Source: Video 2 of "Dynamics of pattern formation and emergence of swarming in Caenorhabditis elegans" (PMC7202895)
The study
The authors place thousands of C. elegans on agar plates with bacterial food and film how the animals move and distribute themselves at high density. They ask how food bacteria, oxygen and the number of animals affect this behaviour.

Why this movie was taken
To follow worms and their food together by time-lapse fluorescence microscopy. The animals are the laboratory strain N2, unmutated. In the study's basic protocol, a droplet of washed worms is dried on the agar a few centimetres from the food, and the worms then search for it. The food is a lawn of E. coli OP50 expressing GFP, so brightness reports where the bacteria are and how concentrated they are. Single greyscale panel; the lawn is the large rounded area with a bright rim in the first frame. The printed clock is real elapsed time (h:min:s), from 00:00:04 to 02:18:01; playback is 250 times real speed. No scale bar is shown.

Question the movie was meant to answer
How do the worms and the labelled bacteria become distributed over time once many animals reach the lawn?

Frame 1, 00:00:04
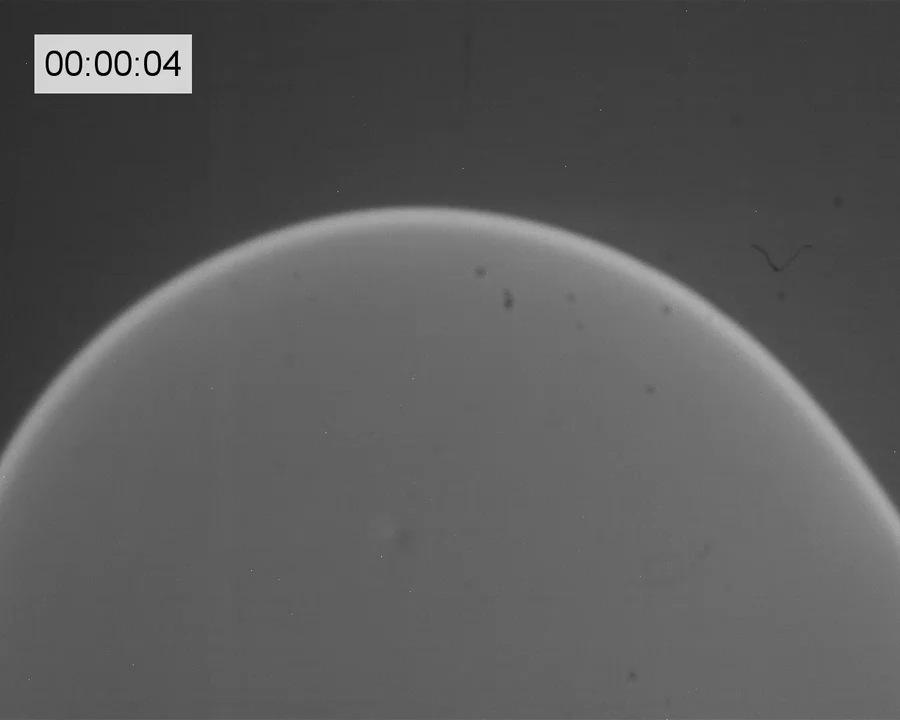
Two living populations are about to meet here: a lawn of *E. coli* OP50 and thousands of N2 worms that will search for it. The worms crawl by undulation, find food by smell and taste, and suck in bacteria with the pumping pharynx. On food they usually slow down, so a lawn tends to retain them. The bacteria are more than prey: in dense lawns they respire and lower local oxygen, which worms sense through neurons such as URX, AQR and PQR, generally preferring levels below that of air. N2 carries a highly active form of the NPR-1 receptor that damps this response, and at ordinary densities it feeds mostly alone. The movie tests whether that holds in a crowd, and whether the crowd in turn rearranges its food.

At this moment the lawn is ungrazed. GFP is nearly even across the interior and rises in a smooth, unbroken rim, where the bacteria are most concentrated, probably because drying carried cells outward and edge cells had more nutrients and oxygen to grow. Some of the extra signal could reflect better GFP maturation in oxygen. No worms, tracks or grazed gaps can be recognised on the lawn or the surrounding agar, so this is the baseline before contact.

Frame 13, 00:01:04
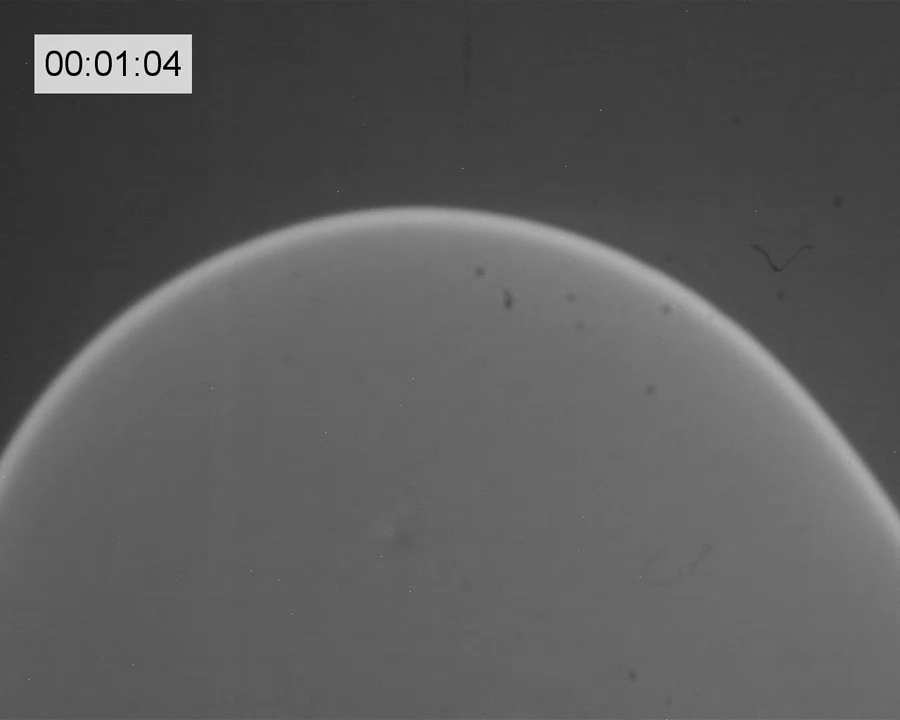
The lawn is still ungrazed, and the bacteria have not visibly redistributed during this minute: the GFP-bright rim remains continuous and in the same position, and the interior remains even. This fits a dense *E. coli* lawn on agar, where growth would probably take tens of minutes or longer to alter the pattern noticeably. Rapid gaps or local bright patches appearing later would therefore point to worms eating or moving bacteria rather than to the lawn changing by itself.

No crawling animal can be identified. The dark marks on and beside the lawn hold their positions, whereas a foraging worm would normally travel several body lengths in a minute. The worms are probably still searching for the food, but unlabelled animals on the dark agar could be hard to see, so the frames cannot show how near they are.

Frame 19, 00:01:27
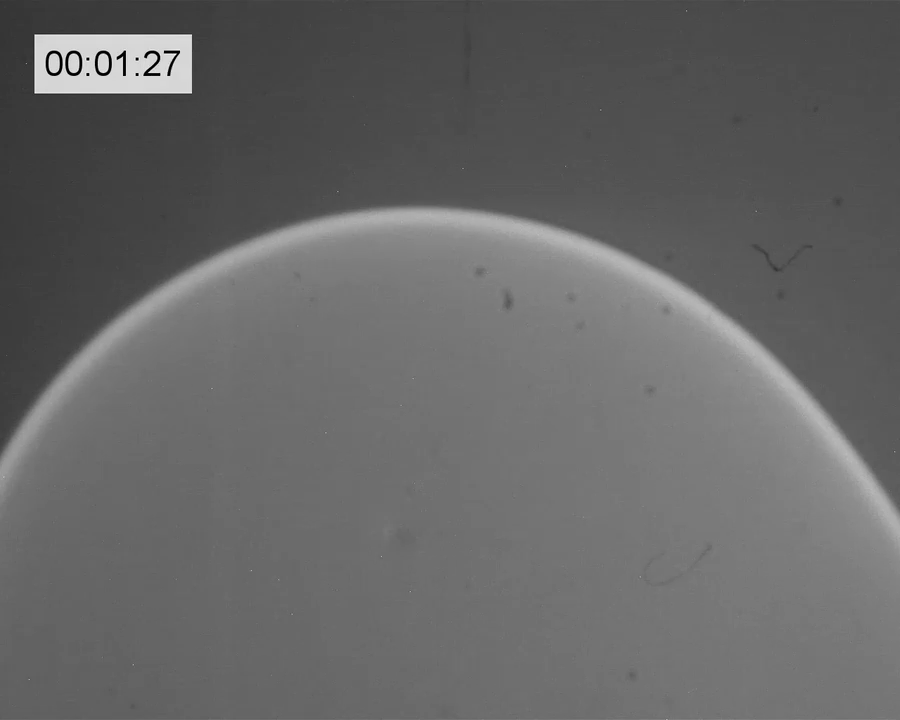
The bacteria have not visibly grown, moved or been eaten in these 23 seconds, and no worm has recognisably reached them. The lawn's GFP signal is slightly brighter, but the bare agar brightened with it, so this is probably a change in illumination or exposure rather than more bacteria. *E. coli* needs at least about 20 minutes to double even in rich conditions, and new GFP takes minutes to mature, so neither could raise the signal this quickly.

The bacterial rim keeps its position and remains unbroken, with no notch where animals might have begun feeding or pushed through. The thin hooked mark inside the lawn looks clearer, but it was already faintly present in the same place and shape, so it gives no evidence of a worm arriving. The food pattern is therefore still the pre-contact baseline, and small brightness shifts shared by lawn and agar should not be read as changes in bacterial density.

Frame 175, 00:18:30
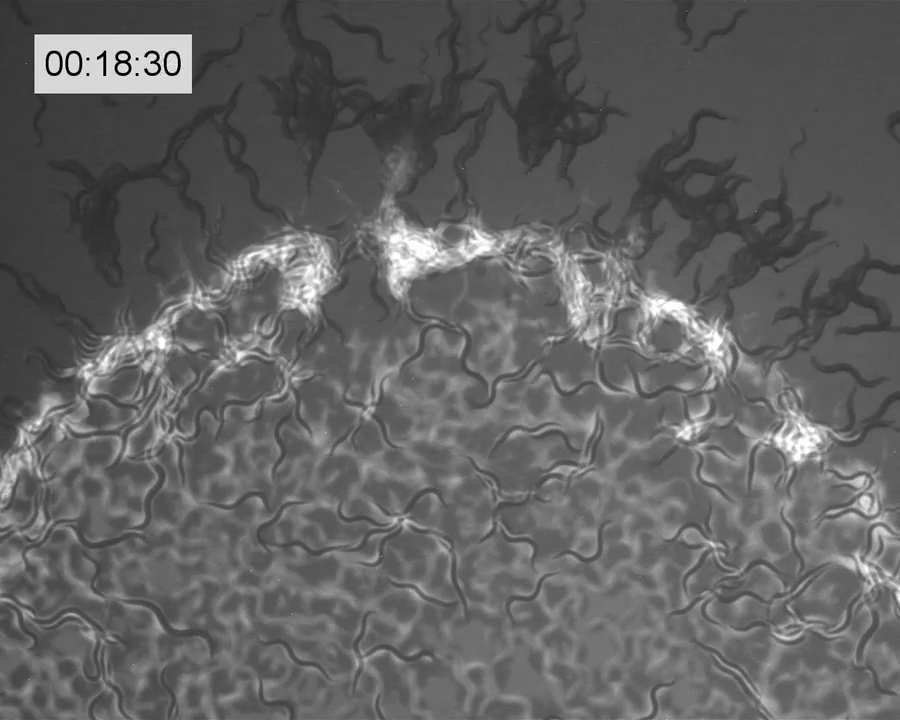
The N2 worms have found the lawn and are gathering at its edge, reorganising the food as they do. The first animals come singly: one crosses the intact rim at about 00:10:37, and by 00:11:11 several have left wavy GFP-rich trails. A dense crowd follows within two minutes. Each trail has GFP-poor flanks, so bacteria are probably drawn into the groove a crawling body leaves; in another movie of this study, a single worm on GFP-labelled OP50 does the same. By 00:15:06 the trails have merged into a mesh across most of the visible interior.

At the edge, the smooth rim has become clusters of entwined worms with GFP between their bodies brighter than the original rim. This is too fast for growth, so the worms are concentrating bacteria, probably by dragging them and trapping them in liquid held between bodies. Slowing on dense food and locally depleted oxygen could hold animals there, even with N2's active NPR-1. Most dark clumps on bare agar contain little GFP, so crowding or capillary adhesion may also bind worms; one clump is already linked to the lawn edge by a faintly GFP-filled bridge.

Worms show clearly on agar, so their earlier absence from view was real.

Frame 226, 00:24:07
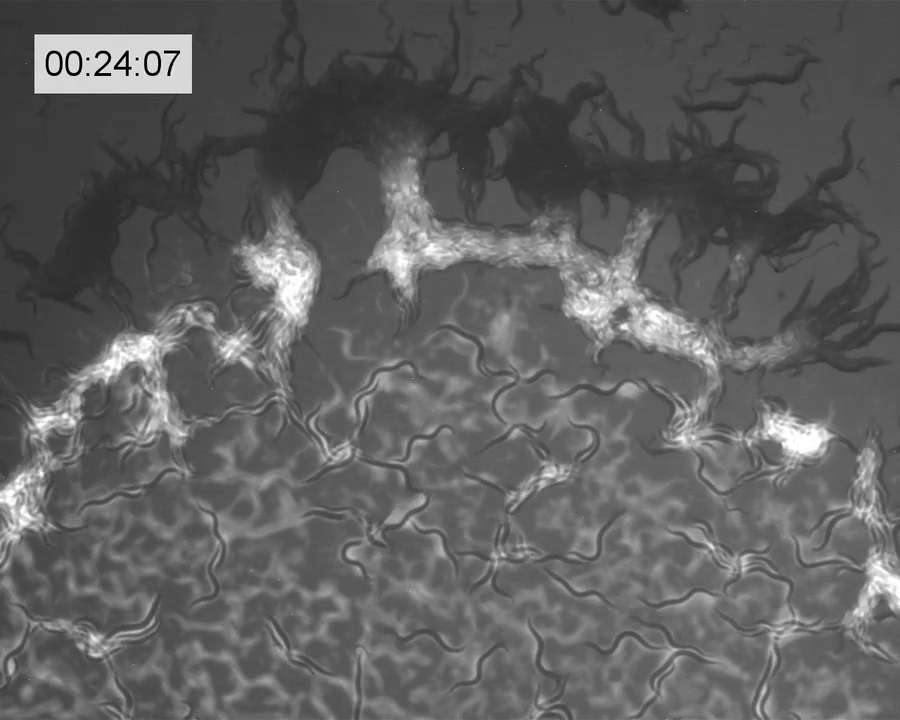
The crowd is joining into a connected network of worms that pulls food off the lawn. Over these 5.5 minutes the separate clumps on bare agar merge into an almost continuous band, while the loose mesh at the lawn edge tightens into fewer, thicker cords. Attraction between touching wet bodies probably drives this coarsening: in C. elegans networks formed in other work, surface tension of the water around the worms held them together against their own pushing (PMC6379388). The bare-agar clumps merge with little GFP inside, so dense bacteria are not required for worms to clump, though oxygen use by the worms themselves could contribute.

Bridges of worms link the two populations, but they can break. The central one snaps by 00:19:02, leaving a plug of GFP stranded in the clump on bare agar; worms close the gap again by about 00:20:45, and GFP fills the rebuilt bridge by 00:21:50. Others fill later, fading toward the outer band, so bacteria are moving outward, probably in liquid between bodies and on crawling animals. Just inside the edge the GFP mesh has thinned, consistent with both collection and feeding; the frames cannot separate them. Deeper in, many worms still move singly, while others meet in small GFP-rich junctions.

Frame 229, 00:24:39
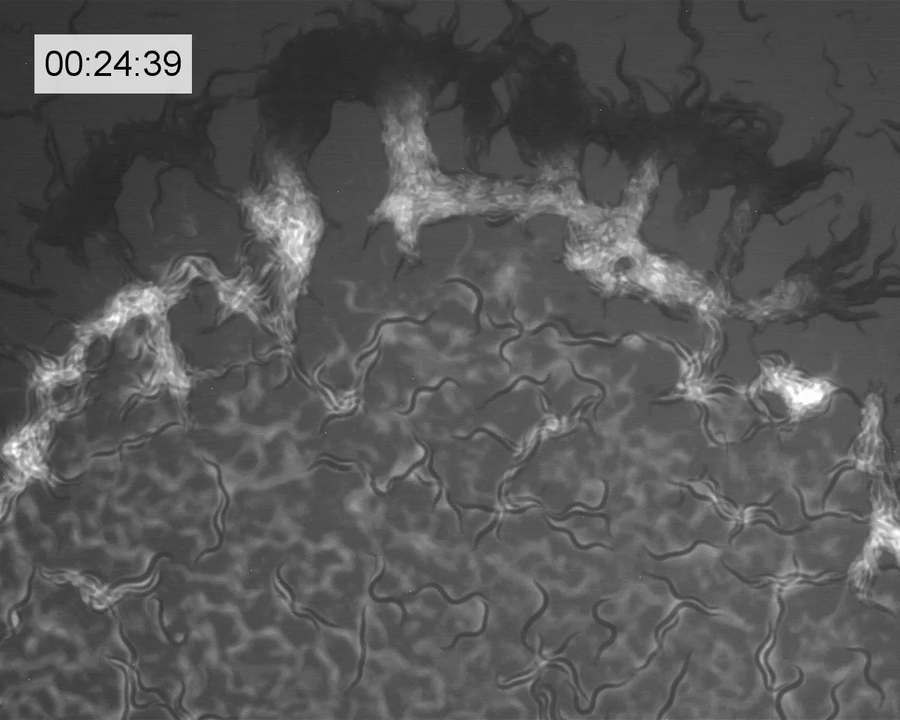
The network mostly keeps its architecture over these 32 seconds while its worms keep rearranging inside it. The whole scene is displaced together, including the stationary GFP trails on the lawn, so the plate or camera moved; the crowd did not migrate off the food. Relative to those trails, the main cords, bridges and junctions are almost where they were, although single worms turn and bend within seconds. Structures outlasting their members' movements suggest that contact and shared liquid hold them.

The clearest real change is at the left bridge, where the GFP-filled neck broadens toward the worms on bare agar. Bacteria are probably being carried in by crawling animals and the liquid between them, continuing the outward transport.

Deeper in the lawn, several lone worms have barely advanced, as expected of N2 slowing on food, though this movie does not show whether they are feeding. The slightly dimmer clusters are not evidence of consumption, because the image dims overall.

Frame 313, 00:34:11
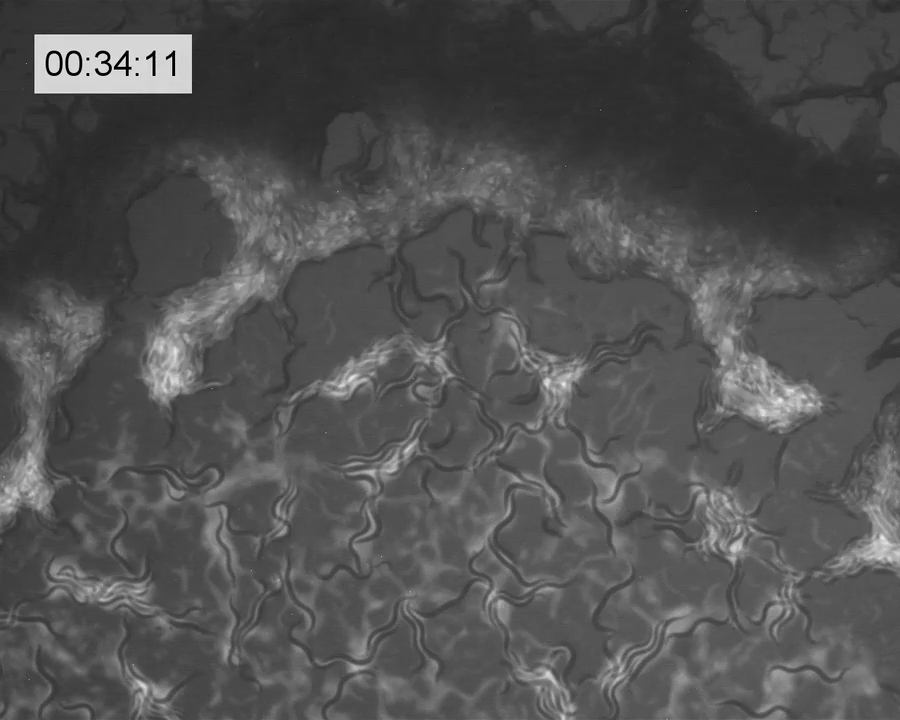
The worm aggregate is coarsening from a network of cords into one broad mass, while its supply of animals keeps growing. The band on bare agar steadily thickens and closes most of the gaps between bridges, probably through continued arrival of worms from outside the lawn as well as merging of clumps already there. The lawn-edge cords shorten and smooth their outlines; the two central GFP-rich masses finally join after 00:32:30, while the left cord separates into two arms. Merging and rupture together resemble a liquid-like network shrinking under capillary attraction, with crawling worms supplying the movement.

GFP inside the aggregate becomes broader and less intense, so bacteria are probably being diluted among more bodies, with feeding possibly removing some too. The thinned strip of lawn has widened inward, and the faint trails left there show that grazing and collection continue. Deeper in, formerly scattered worms now share GFP-rich bundles, so aggregation is extending into the remaining lawn.

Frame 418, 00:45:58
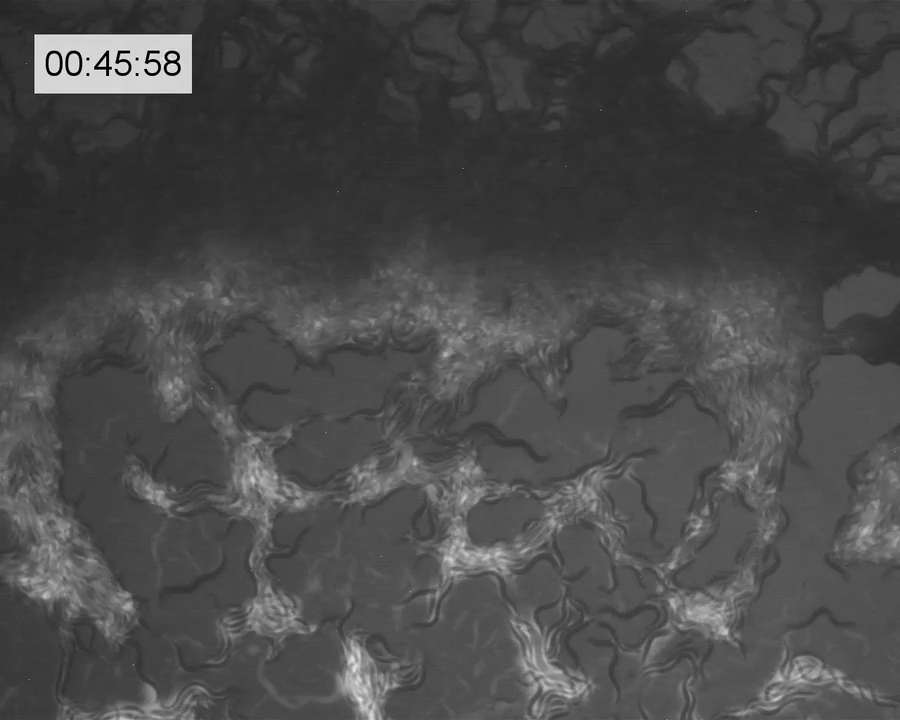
The aggregate has begun to move as a body into the lawn, collecting food at its front and leaving little behind. Its front advances mainly by merging: worm fingers reach the GFP-rich bundles ahead, join them and draw them in. The spaces enclosed between fingers then shrink, with one large loop forming by 00:39:48 and closing after 00:43:45. On the far side, parts of the band on bare agar open into gaps and smaller clumps, so worms are probably shifting forward, not only accumulating.

The GFP-bright zone travels with the front, and ground it occupied at 00:34:11 is now covered by dark worms. Feeding probably depletes bacteria there, although forward transport, dilution and stacked bodies hiding GFP could contribute.

Ahead, the loose bacterial mesh fades progressively and is almost gone by 00:43:45. The remaining visible food is mostly inside bundles, so bacteria are now concentrated where worms are, which would favour feeding together over foraging alone.

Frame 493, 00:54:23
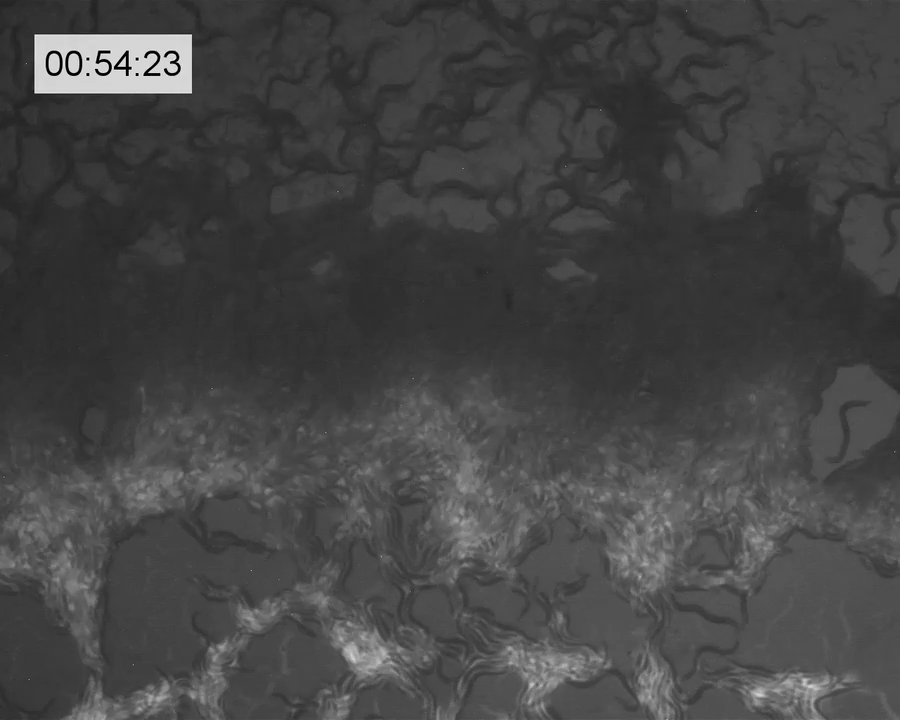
The aggregate has become a travelling swarm: its front advances roughly two worm lengths into the lawn while its rear edge also withdraws, by less, so the band shifts and broadens. The front moves by bridging. Fingers join the GFP-rich cord ahead, enclose bare patches, and worms then cross and fill them; the large right-hand loop is split by strands of worms at 00:52:44 and closed by 00:54:23. This keeps feeding the swarm bundles already loaded with bacteria.

The GFP gradient moves with the swarm, bright at the front and dark behind, and the previous bright zone is now dark worms. Little GFP appears on the agar exposed at the rear, which supports depletion or removal of bacteria over bodies merely hiding it. Forward transport still cannot be separated from feeding.

Behind the swarm, worms loosen into single animals and thin strands. Probably, scarce food and recovering oxygen there let them roam, while food and bacterial respiration at the front retain them. That asymmetry could drive the swarm forward without a leader.

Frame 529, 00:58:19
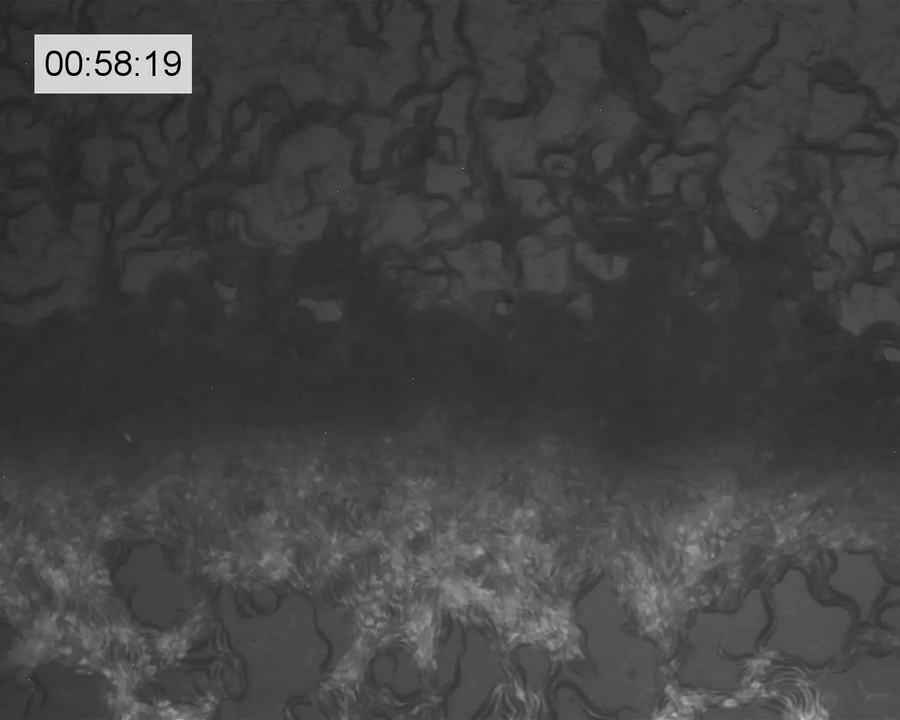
The swarm is now translating as a unit: over four minutes both its GFP-rich front and its rear shift into the lawn by roughly one worm length. The rear, which lagged earlier, keeps pace this time, so worms leave it about as fast as the front gains ground. Single N2 on bare agar typically cover that distance in seconds, so swarm speed is probably set by how fast the crowd clears its food, not by crawling.

Worm strands first divide and narrow the bare loops ahead; central lobes then join the next cord by about 00:57:11. Its brightest bundles spread into a broader, dimmer front, suggesting their bacteria are shared among more worms.

Ground that glowed at 00:54:23 along the inner edge is already dark, while newly exposed agar behind shows little GFP. This strengthens the case for depletion, with feeding the likely cause. Worms behind keep rearranging in loose strands, consistent with roaming where food is scarce.

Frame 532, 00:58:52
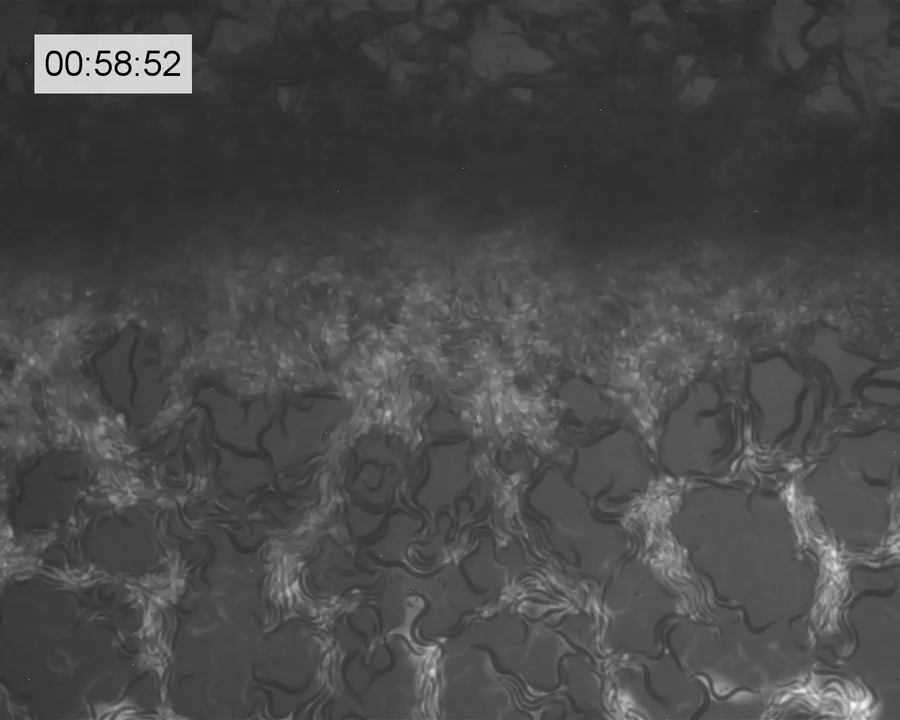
The swarm has barely advanced in these 33 seconds. Swarm, bare loops and cords are displaced together by the same amount, so the plate was repositioned to keep up with the swarm; this is not a surge of worms. Within the moved pattern, bridging continues: one worm now lies across the narrowing left loop, and a strand of bodies divides the loop right of centre.

The newly exposed ground shows what the swarm will meet. Worms there have already gathered the bacteria into a network of GFP-rich bundles, with only faint residues between them. The main swarm therefore advances into food concentrated by animals ahead of it. Many bodies lie side by side with GFP between them, and several bundles run toward the front, offering ready bridges. A smooth GFP pool fills the curve of a worm near a central bundle, supporting the idea that liquid held against bodies traps bacteria. Oxygen is not measured here. In another movie of this study a probe lying among a similar loose network still read about 18%, and fell below 2% only once a swarm had covered it, so low oxygen probably holds worms in the main body more than in these bundles.

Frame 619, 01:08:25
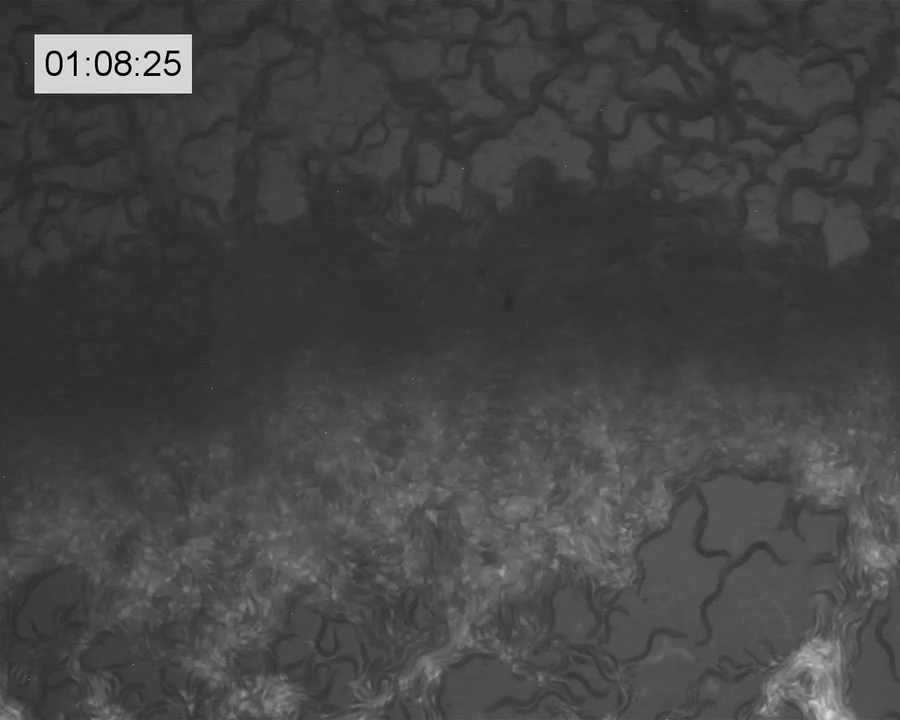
The swarm keeps translating at a steady pace, about one worm length every seven minutes measured at the boundary between dark and GFP-rich worms, and its rear withdraws just as fast. Its leading edge is no longer even: it gains nearly two worm lengths on the left and centre but only about one on the right. Where GFP-rich cords lie closely spaced ahead, worms cross the bare loops and absorb them: the deep central arch is still open at 01:03:22, is being filled at 01:05:03 and is gone by 01:06:44. On the right, neighbouring gaps have joined into one large bare area that only a few worms cross, and the front lags there. Local advance therefore seems to follow contact with loaded bundles, probably because bare agar offers neither food to retain worms nor wet bodies to bridge to.

The dark zone moves inward with the front, and absorbed cords become a broad, dimmer glow, as expected if their bacteria are shared and eaten. Behind, the swarm unravels into a net of dark strands with little GFP. Worms there still touch each other, so adhesion probably slows their dispersal even after food is depleted.

